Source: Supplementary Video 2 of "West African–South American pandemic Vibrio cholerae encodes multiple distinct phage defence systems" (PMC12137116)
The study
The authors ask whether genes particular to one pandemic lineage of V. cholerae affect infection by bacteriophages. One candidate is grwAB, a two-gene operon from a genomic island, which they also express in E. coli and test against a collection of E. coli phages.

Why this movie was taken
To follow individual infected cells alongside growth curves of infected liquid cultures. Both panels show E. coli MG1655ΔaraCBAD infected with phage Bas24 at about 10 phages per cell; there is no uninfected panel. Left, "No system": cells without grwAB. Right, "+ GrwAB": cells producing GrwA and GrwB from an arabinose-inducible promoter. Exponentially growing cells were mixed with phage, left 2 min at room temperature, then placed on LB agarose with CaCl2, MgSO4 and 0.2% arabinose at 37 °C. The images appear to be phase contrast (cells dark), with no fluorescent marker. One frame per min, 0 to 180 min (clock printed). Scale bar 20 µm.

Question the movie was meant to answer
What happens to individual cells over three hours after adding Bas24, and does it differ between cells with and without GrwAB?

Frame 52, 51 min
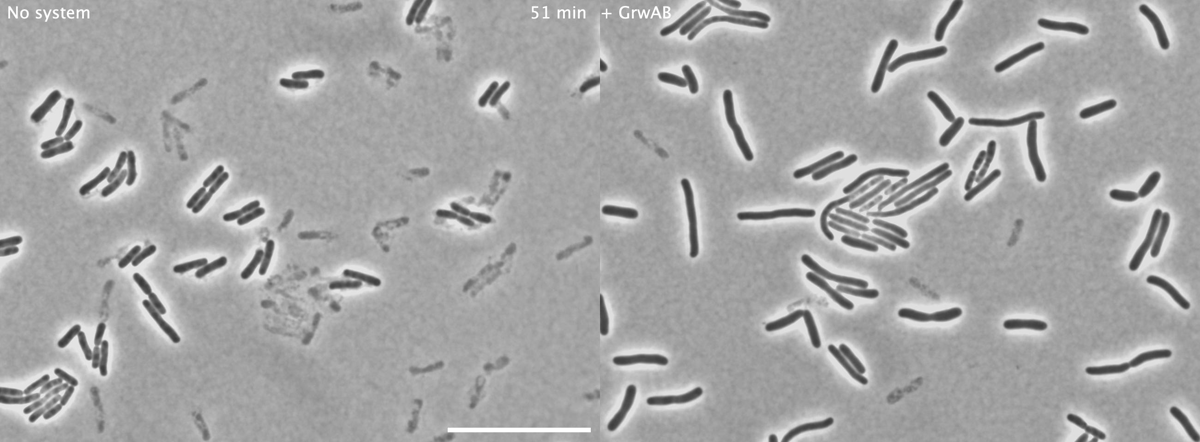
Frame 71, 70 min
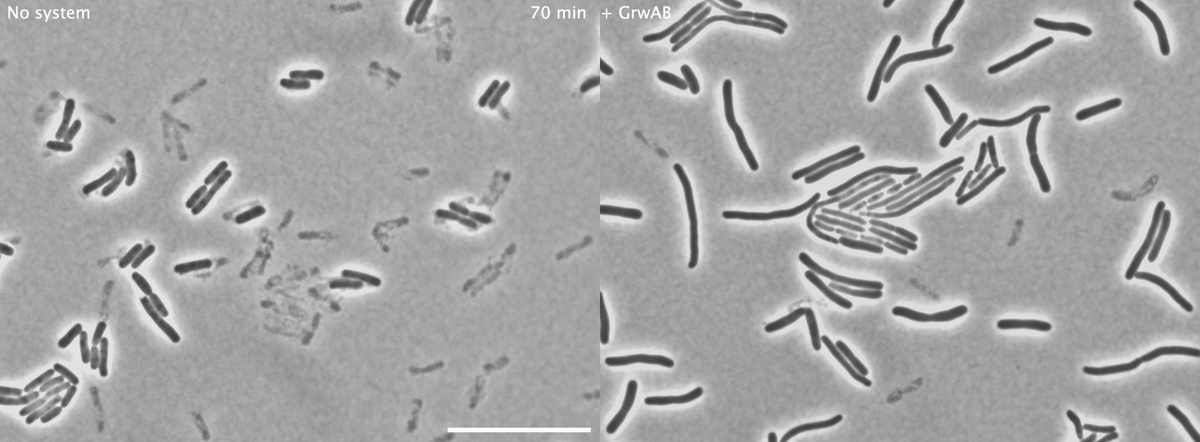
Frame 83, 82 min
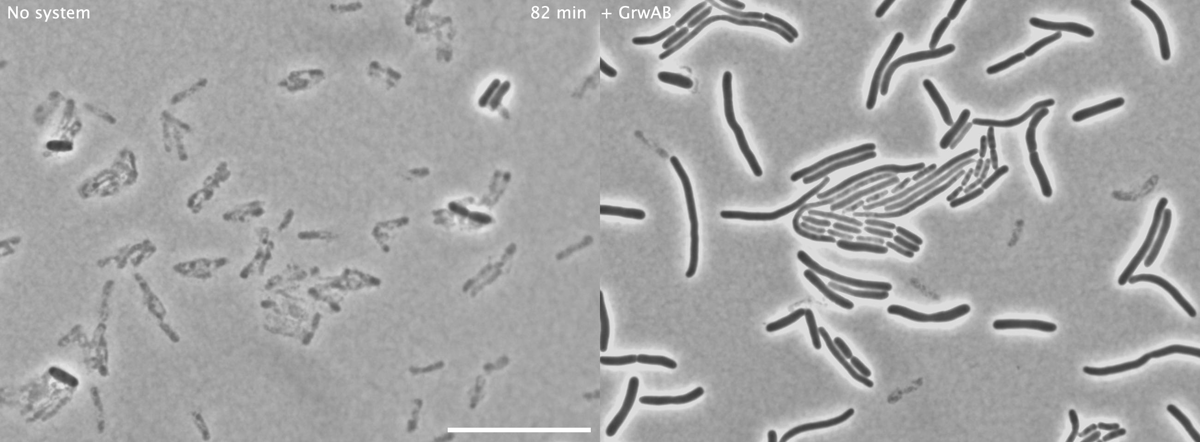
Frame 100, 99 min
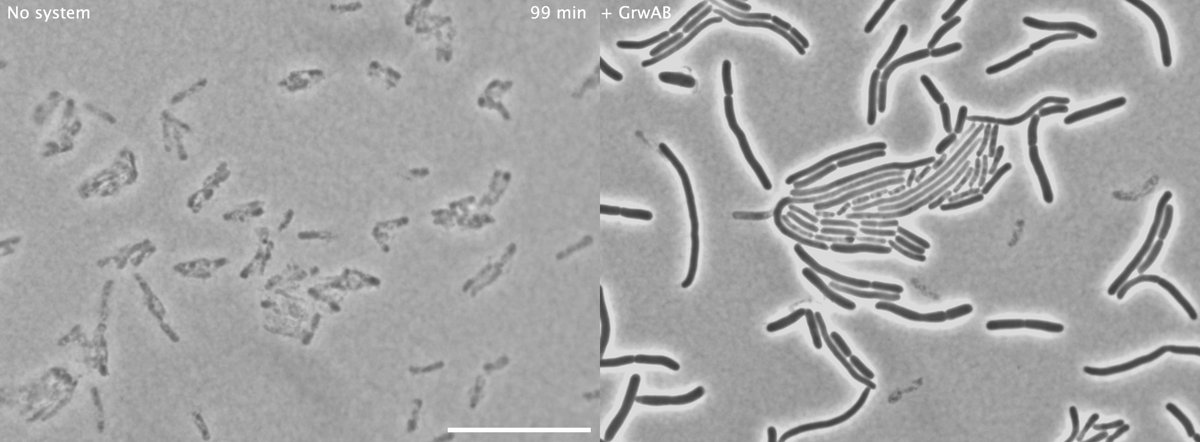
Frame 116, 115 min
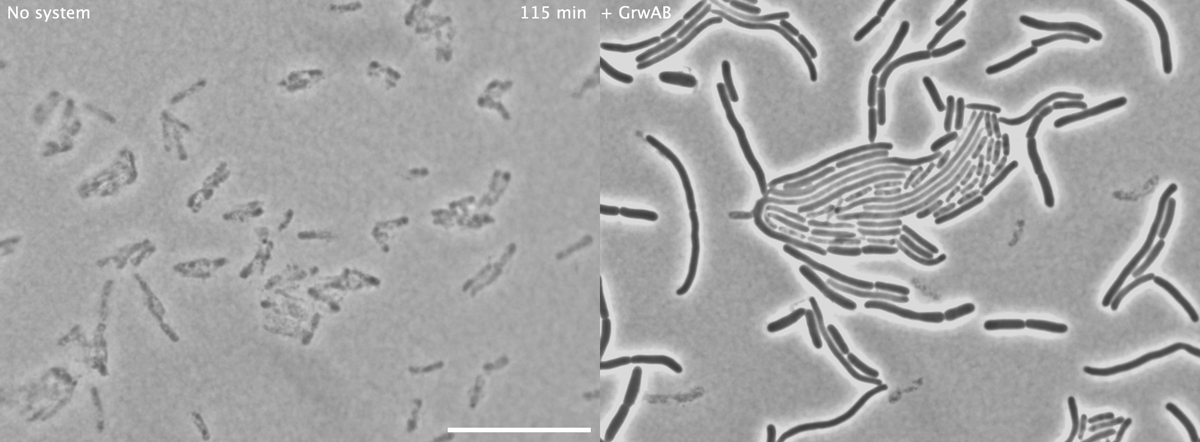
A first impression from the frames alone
Normally dividing lineages and division-blocked filaments coexist, apparently inherited by lineage. Seen: a short-celled family beside the cluster divides about every 30 min and stays short, while touching relatives or neighbours lengthen with few divisions. Rows of short cells inside the cluster lie between long undivided rods for over an hour. The contrast follows families rather than position, because both types share the same medium and phage exposure. Inference: filaments may be cells where phage entered and GrwAB stopped it at a cost (DNA damage and SOS, a phage division inhibitor, or GrwAB acting on host DNA), while the short family was never infected or cleared phage early. Variable GrwAB induction is the main rival. Filamentation could then be a visible scar of a survived infection.

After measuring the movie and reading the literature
Few normal dividers grow beside phage-induced long rods
After phage was added to defended E. coli, most cells became slow-growing long rods while about 3 of some 55 starting cells gave families that kept dividing, and in the one division that could be followed directly a normal family and a long rod came from sister cells.

What decides whether a defended bacterium carries a scar from phage? The movie shows two fates but cannot show their cause: phage DNA, SOS activity and GrwAB level are all unlabelled.

Seen: in the GrwAB panel most cells become long rods, while about 3 of some 55 starting cells give families that stay short. In the one family measured, divisions come about every 30 min and summed length grows at 1.9 doublings per hour; its touching neighbour grows at 1.2 and first divides near frame 80. So at least that neighbour is slowed as well as division-delayed.

The first reader thought the state was inherited by lineage. The counts do not support that. The short state persists for several divisions, but one founder seen dividing about 10 min into the movie gave a short family from one daughter and a long rod from the other. Of 10 sister pairs, 2 split clearly, 1 was intermediate, 7 matched and none was normal on both sides. About one discordant pair is expected if cells are hit independently, so no special partition is needed. In the no-system panel, lysis timing was no more alike within families than by chance (7 of 13 mixed, 7.8 expected).

The paper's Supplementary Fig. 2a shows no-phage GrwAB cells growing as short-celled colonies, so rods require phage. First-round infection seems incomplete: without GrwAB, cells lyse in two waves, and late-wave cells more often came from founders that had divided (18/30 against 15/50, p=0.011). The simplest inference is that the short families were not entered, or cleared phage early. Three measurements cut against it or fail to help: late-wave cells grew only slightly faster, banding did not separate the waves (p=0.45), and the apparently uninfected share differs between panels (3/55 against 17/62). Variable GrwAB levels acting after entry remain possible.

The paper calls the long cells 'non-dividing'. Of 25 rods that I could score, undivided at about 60 min, 20 divided visibly by 180 min and 5 did not. Delay fits these rods better than permanent block, though some later lyse. The dividing minority and resumed divisions are not mentioned in what I read. Supplementary Fig. 2b appears to be this same field, so it adds no repeat.

The kind of result is known: CRISPR-protected Pseudomonas split into unaffected dividers and lagging, filamentous, SOS-positive cells (PMC12409350). What is left is a type IV restriction case, one directly followed sister split and the later divisions. Labelled phage DNA with an SOS reporter would decide the cause.

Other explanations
GrwAB level varying between cells and setting how quickly infection is cleared: ~15%, not excluded. Induction differences without phage: ~5%; the no-phage stills are uniform and one recently divided pair split.
All cells entered, a few cleared without a scar: ~15%, cannot be separated here from non-entry; overlaps with the previous rival.
Escaper phage or resistant host mutants: ~2%; 3 in 55 is too frequent for spontaneous mutants (inference).
Position or crowding: ~1%; both types touch.
Image artefact: <1%; divisions are visible directly.
For the sister split, plain independence is enough: with ~5% of cells normal, about 1 discordant pair in 10 is expected by chance against 2 seen.

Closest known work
Nearest: PMC12409350 (opened, passages): CRISPR-immune P. aeruginosa under phage; a subpopulation shows division lag, filamentation and SOS while other cells divide at the unaffected rate. Same: two coexisting fates behind a DNA-targeting defence. Left as new: the case of a type IV restriction system with Bas24, one directly followed sister split, and 20 of 25 rods later dividing.
PMC10714956 (opened, passages): T5 Hdi blocks FtsZ; argues that one daughter may escape if an infected cell divides early. A possible logic for a split; no defence system, and no Bas24 homologue is known to me.
PMC13190303 (opened, passages): without SNIPE, partial infection gives a second lysis round in neighbours; SNIPE cells grow to confluence.
PMC8565348, PMC12409352 (BrxU; not opened).

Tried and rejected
Phase banding as an infection marker: failed (p=0.45; septa and fragments contaminate it). Automatic lineages in the cluster: broken by merging, replaced by reading enlarged frames. Width (0.92 vs 0.80 um early vs late, p=0.003): confounded by crowding. Family concordance of lysis waves: none beyond chance (7 of 13 mixed vs 7.8 expected, P=0.42). Partition of phage between sisters as a needed explanation: rejected as unnecessary. A check failed (module missing).

